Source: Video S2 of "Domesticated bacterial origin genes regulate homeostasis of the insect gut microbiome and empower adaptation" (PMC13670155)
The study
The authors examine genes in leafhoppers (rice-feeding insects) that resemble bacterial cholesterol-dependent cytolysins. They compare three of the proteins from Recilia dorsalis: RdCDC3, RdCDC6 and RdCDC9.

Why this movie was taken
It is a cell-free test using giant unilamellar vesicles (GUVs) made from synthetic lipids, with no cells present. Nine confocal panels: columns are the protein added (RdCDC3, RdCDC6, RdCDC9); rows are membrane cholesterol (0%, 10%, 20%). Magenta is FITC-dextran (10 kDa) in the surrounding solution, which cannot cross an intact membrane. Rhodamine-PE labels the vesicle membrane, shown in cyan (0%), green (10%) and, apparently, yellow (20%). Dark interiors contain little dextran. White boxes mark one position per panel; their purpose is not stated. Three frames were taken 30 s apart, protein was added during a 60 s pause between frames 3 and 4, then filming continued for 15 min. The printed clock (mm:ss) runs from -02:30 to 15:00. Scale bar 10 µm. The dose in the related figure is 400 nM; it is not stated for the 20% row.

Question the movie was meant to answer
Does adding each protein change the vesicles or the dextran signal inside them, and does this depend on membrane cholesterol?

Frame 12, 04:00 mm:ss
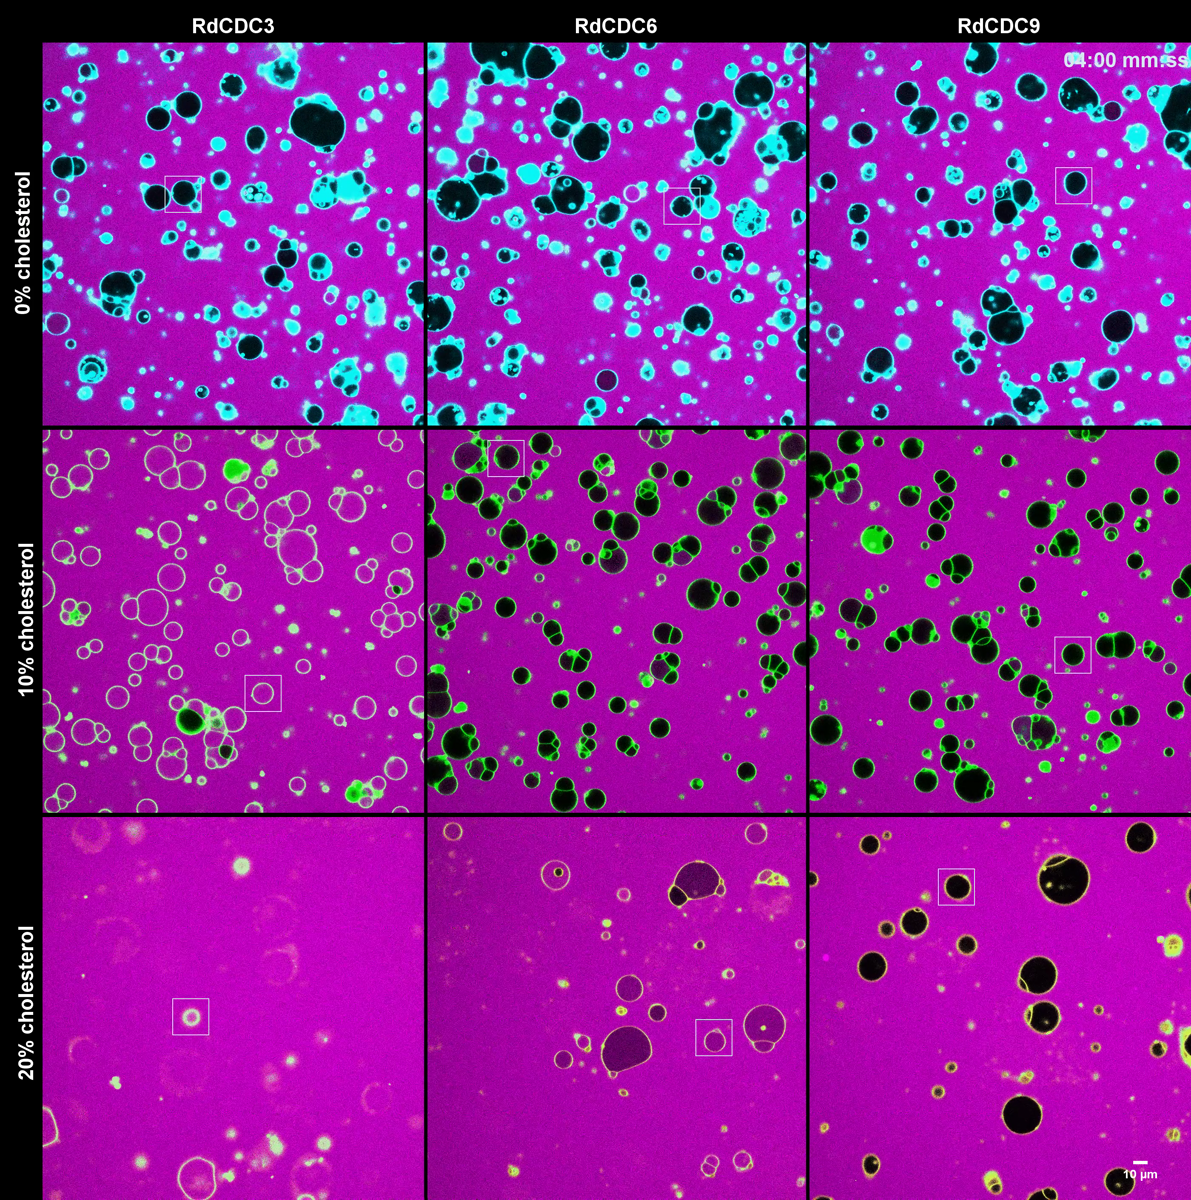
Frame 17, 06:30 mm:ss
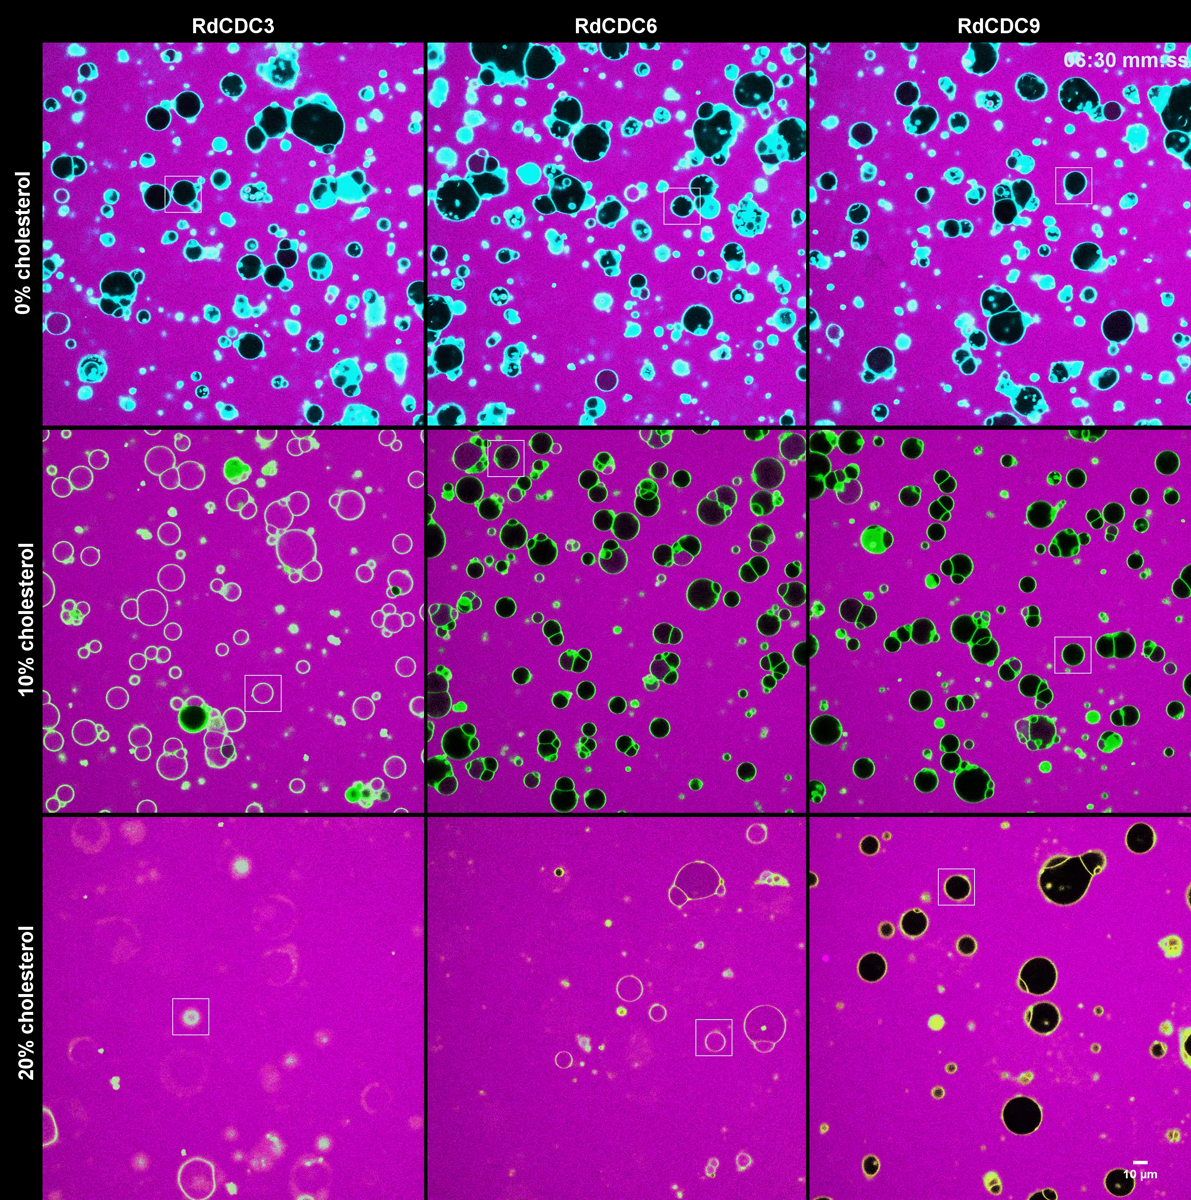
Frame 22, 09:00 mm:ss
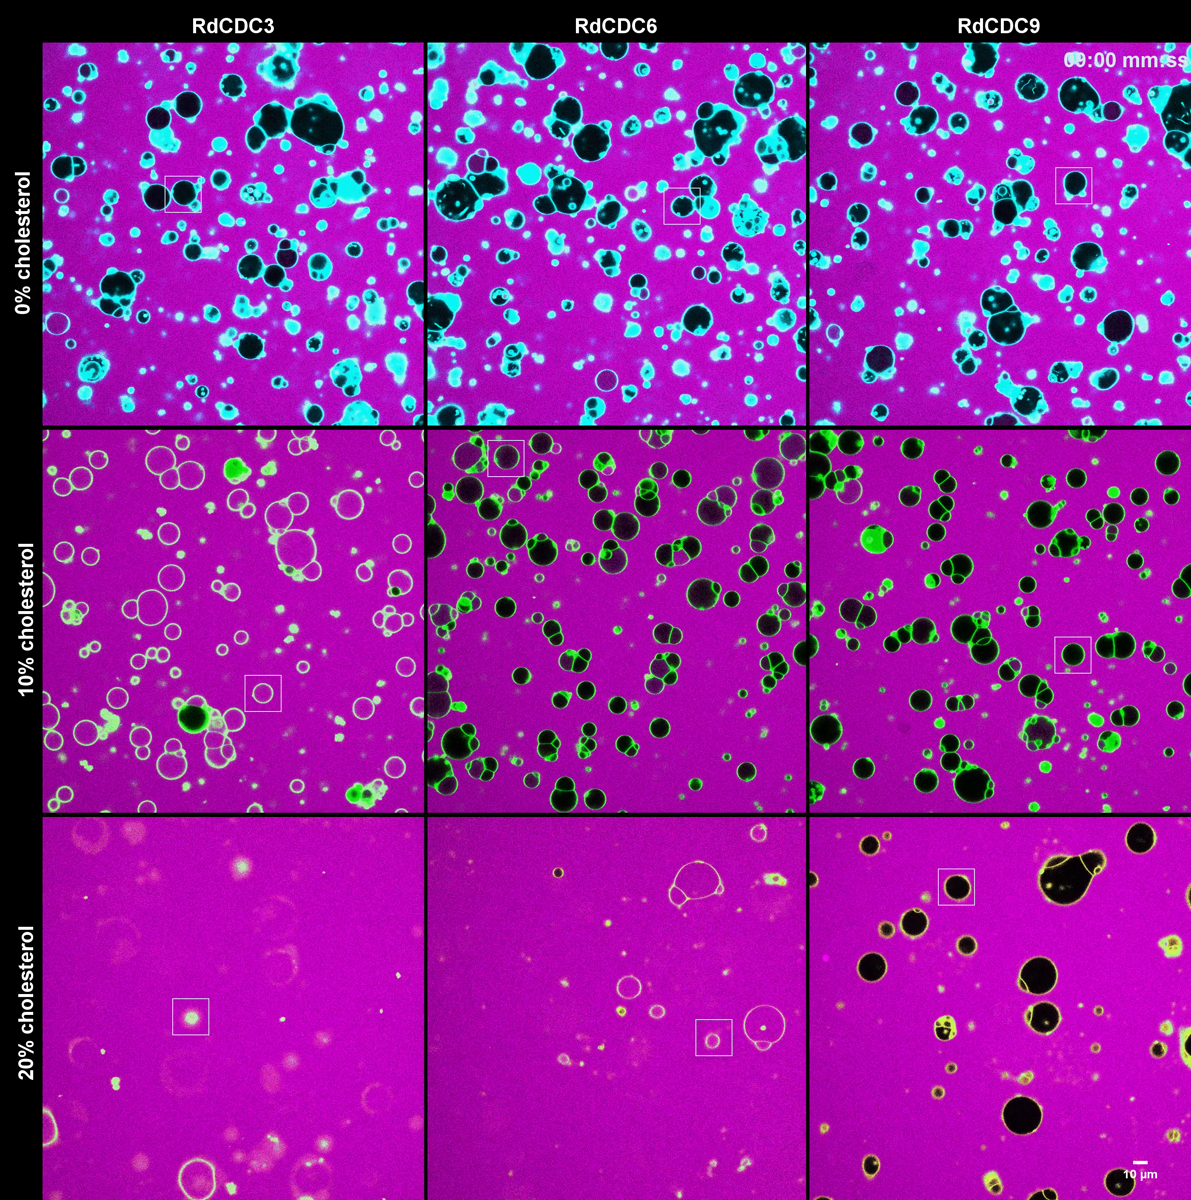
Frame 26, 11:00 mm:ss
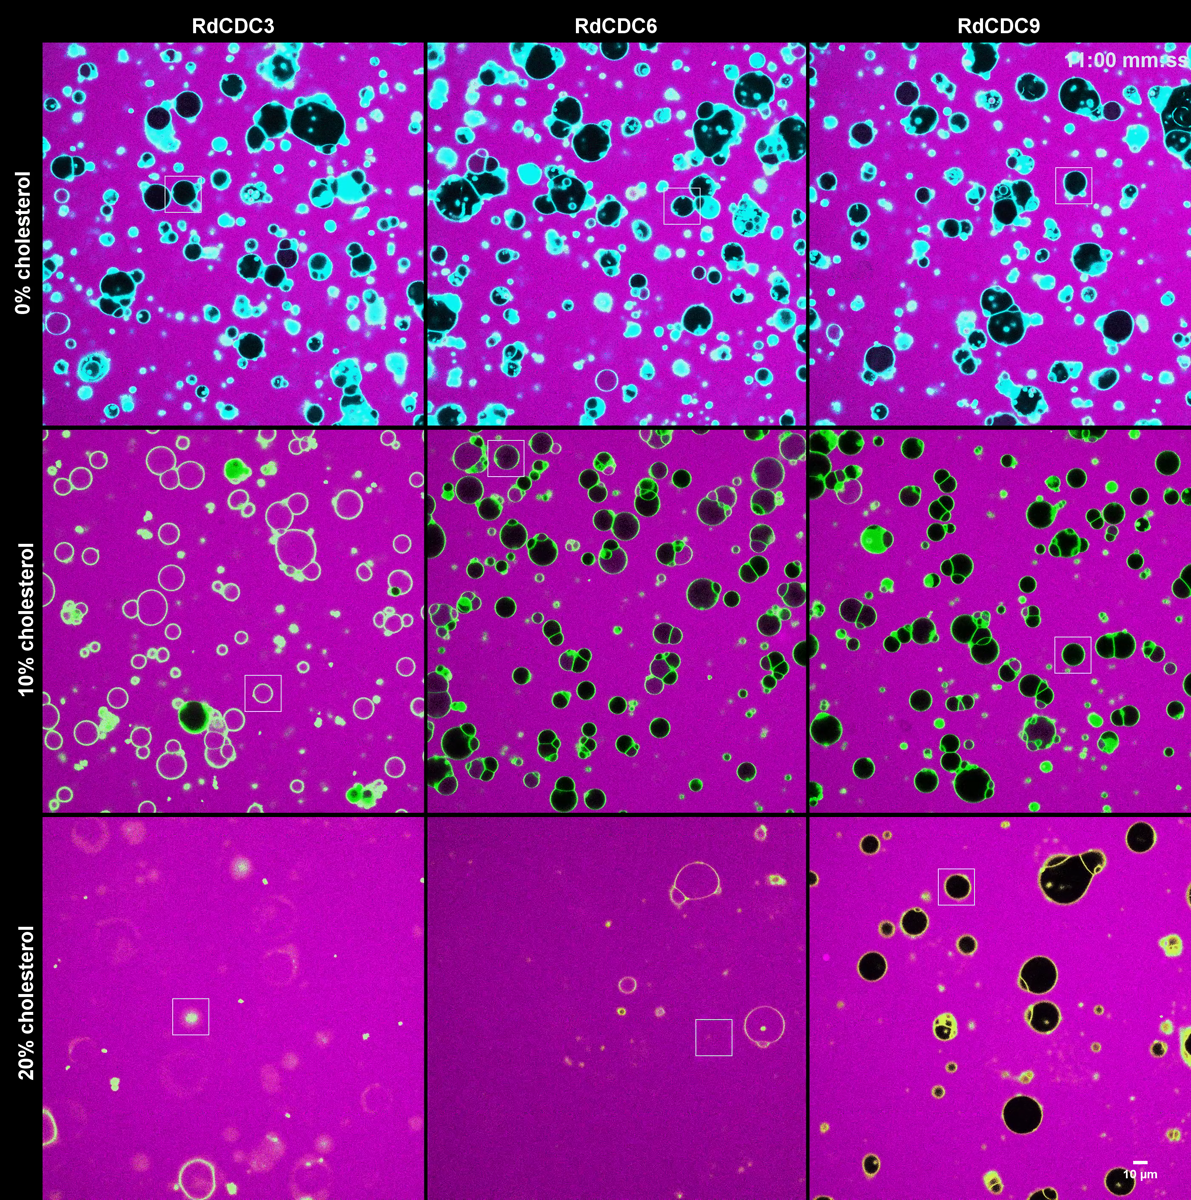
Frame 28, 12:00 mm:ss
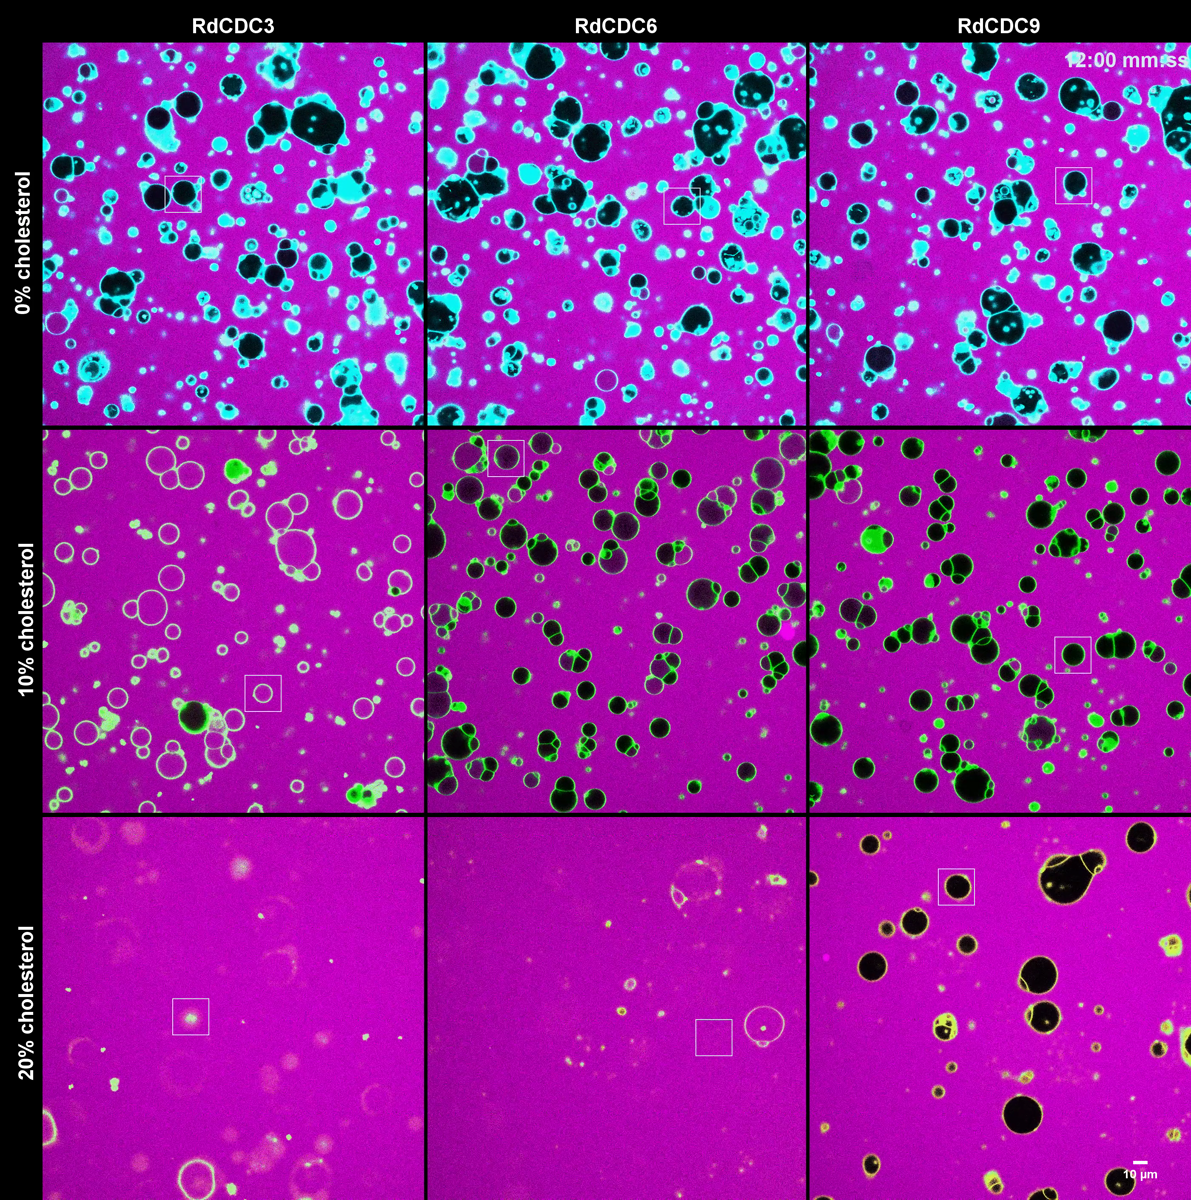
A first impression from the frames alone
Perforated vesicles keep shrinking as sharp rings after filling. Seen: the boxed ring tightens to a spot by 10:30, the central ring narrows to a remnant by 12:00, and the last large ring narrows late from about 29 to 22 µm while its rim and the lipid dot inside it stay visible. They do not shrink together, which argues against a shared focus shift. Inference: once pores release the volume constraint, membrane area may be lost as protein-lipid particles or folded into clumps. Rising of equilibrated vesicles remains a strong alternative, because a cap section also looks smaller, and a 0% vesicle that leaked before protein also became smaller.

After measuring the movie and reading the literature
Perforated vesicles dwindle after dye gets in
In ten of eleven artificial vesicles followed after an insect pore protein let dye in, the vesicle's outline shrank or vanished only after dye had entered (the eleventh was lost before this could be measured), but one focal plane cannot settle whether the vesicles truly shrank, flattened or lifted away.

What could not be tested comes first. There is no z-stack, so no true diameter was measured, and the condition RdCDC6 at 20% cholesterol exists in one panel only. Dye entry alone also does not predict dwindling: none of the leaky RdCDC6 vesicles at 10% cholesterol shrank by 5% (0 of 4 in each of two movies), and the bacterial toxin PLO gave only mild change (11 of 22 leaky rings by 5%; 3 of 36 rings by 10%).

The observation itself holds. Of 11 hand-picked rings in the panel, 10 filled with dextran before their radius fell to 90%, by 1.5 to 9.5 minutes; one was lost too early to judge. The boxed ring closes to a disc and is gone by frame 26, the central ring becomes a fading spot, and the last large ring narrows from about 29.6 to 21.3 µm. Their timing differs widely. Same-lipid vesicles with RdCDC9 stayed the same (0 of 13 smaller by 10%).

A related effect is seen with RdCDC3 at 10% cholesterol: 43 of 52 rings in this movie, 40 of 51 in S1 and 22 of 41 in S3 ended at least 10% smaller; RdCDC9 and cholesterol-free panels gave none.

The cause stays open. For motion through the plane: section fluorescence stays constant as three of four measured rings narrow, a filled disc precedes loss, the boxed ring leaves no remnant and centres shift by 3-5 px. In RdCDC3 panels the drop in squared radius depends weakly on size, as an offset plane would give. Against motion alone: a dot inside the large ring stays sharp and fixed, S1 rings barely move sideways, and in one nested pair the outer ring contracts from 14.6 to 12.0 px while the sealed inner vesicle stays in focus and does not shrink; the inner grows slightly, then fills and dwindles itself. That is one case, but it argues against a shared focus drift.

I give even odds to some real contraction, deflation or flattening, and 0.2 to membrane lost as particles, which was not seen. An earlier argument from lumen brightness against radius is withdrawn, because sealed RdCDC9 vesicles show the same correlation.

The source mentions 'gradual deformation' with RdCDC3 and its supplement legends list only dye curves; its figure images could not be opened. Melittin's phased shrinkage and listeriolysin's loss of large vesicles are the nearest known results. What is left as new is the fill-then-dwindle order with RdCDC6 at 20% cholesterol.

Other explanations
(a) Lift-off or vertical movement after density equalises, 0.4 as main cause in RdCDC6 20%. For: flux conserved in 3 of 4 rings measured, disc stage, boxed ring leaves no remnant, 3-5 px sideways shifts. Against: fixed dot, in-focus inner vesicle (one case each), pinned S1 rings (different protein). (b) Shared focus drift, under 0.1. For: transient excursions; r0^2-r1^2 depends only weakly on size in RdCDC3 10% (exponent 0.20 +/- 0.34 main, 0.41 +/- 0.17 S1, 0.39 +/- 0.20 S3), as a common plane offset would give. Against: sealed inner vesicle did not shrink over frames 10-22; 90% times spread over frames 11-29; controls unchanged. (c) Flattening or spreading below the plane, about 0.2: pores free the volume and burst ghosts lie on the glass; no wide patch remained under the boxed ring. (d) Bleaching or compression, under 0.05: control flux about 0.94-1.07.

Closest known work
Nearest: PMC3705284 (opened, passages): melittin 'phased shrinkage' of giant liposomes, with bright particles on the surface and rapid size loss. Same: perturbed giant vesicles lose size. Differs: peptide, dark-field, rapid, particle formation seen. PMC4841516 (opened, passages): listeriolysin O, a bacterial CDC, reduces the number of DOPC/cholesterol GUVs above 3 µm and permeabilises them; proposed lineactant destruction. Same: CDC, cholesterol, loss of large GUVs. Differs: population endpoint, no single-vesicle time course in the passages read. Source PMC13670155 (opened): 'gradual deformation' with RdCDC3. Left as new: the fill-then-dwindle order per vesicle with RdCDC6 at 20% cholesterol (10 of 11), and size measurements for RdCDC3. Other search hits were not opened.

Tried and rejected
Dextran brightness as a height marker: sign of plane movement inconsistent. Constant-flux test: fits rigid vertical motion, but partial lipid loss plus condensation can match, so not decisive. Touching pairs: centre distance vs radius sum 0.88 vs 0.82 (main, 10 pairs), 0.97 vs 0.78 (S1, 14), 0.94 vs 0.83 (S3, 20); gaps open, which fits sections of unmoved centres as well as pinned shrinkage; mixed. Lumen-radius correlation as support, withdrawn: within RdCDC6 10% panels it is -0.40 and -0.48 after controlling for size, but no leaky ring was 5% smaller, and it also appears in sealed S3 RdCDC9 (-0.79), so it is probably optical contamination of the lumen reading; in filled RdCDC3 rings it is opposite in sign (+0.15, +0.26, +0.57). Small control deviations: RdCDC3 0% 2 of 17 at least 5% smaller, 6 of 17 more than 5% larger; RdCDC6 10% 10 of 37 larger; S3 RdCDC9 2 of 35 smaller. Radii below about 3 px are unreliable. The 11 rings were hand-picked.

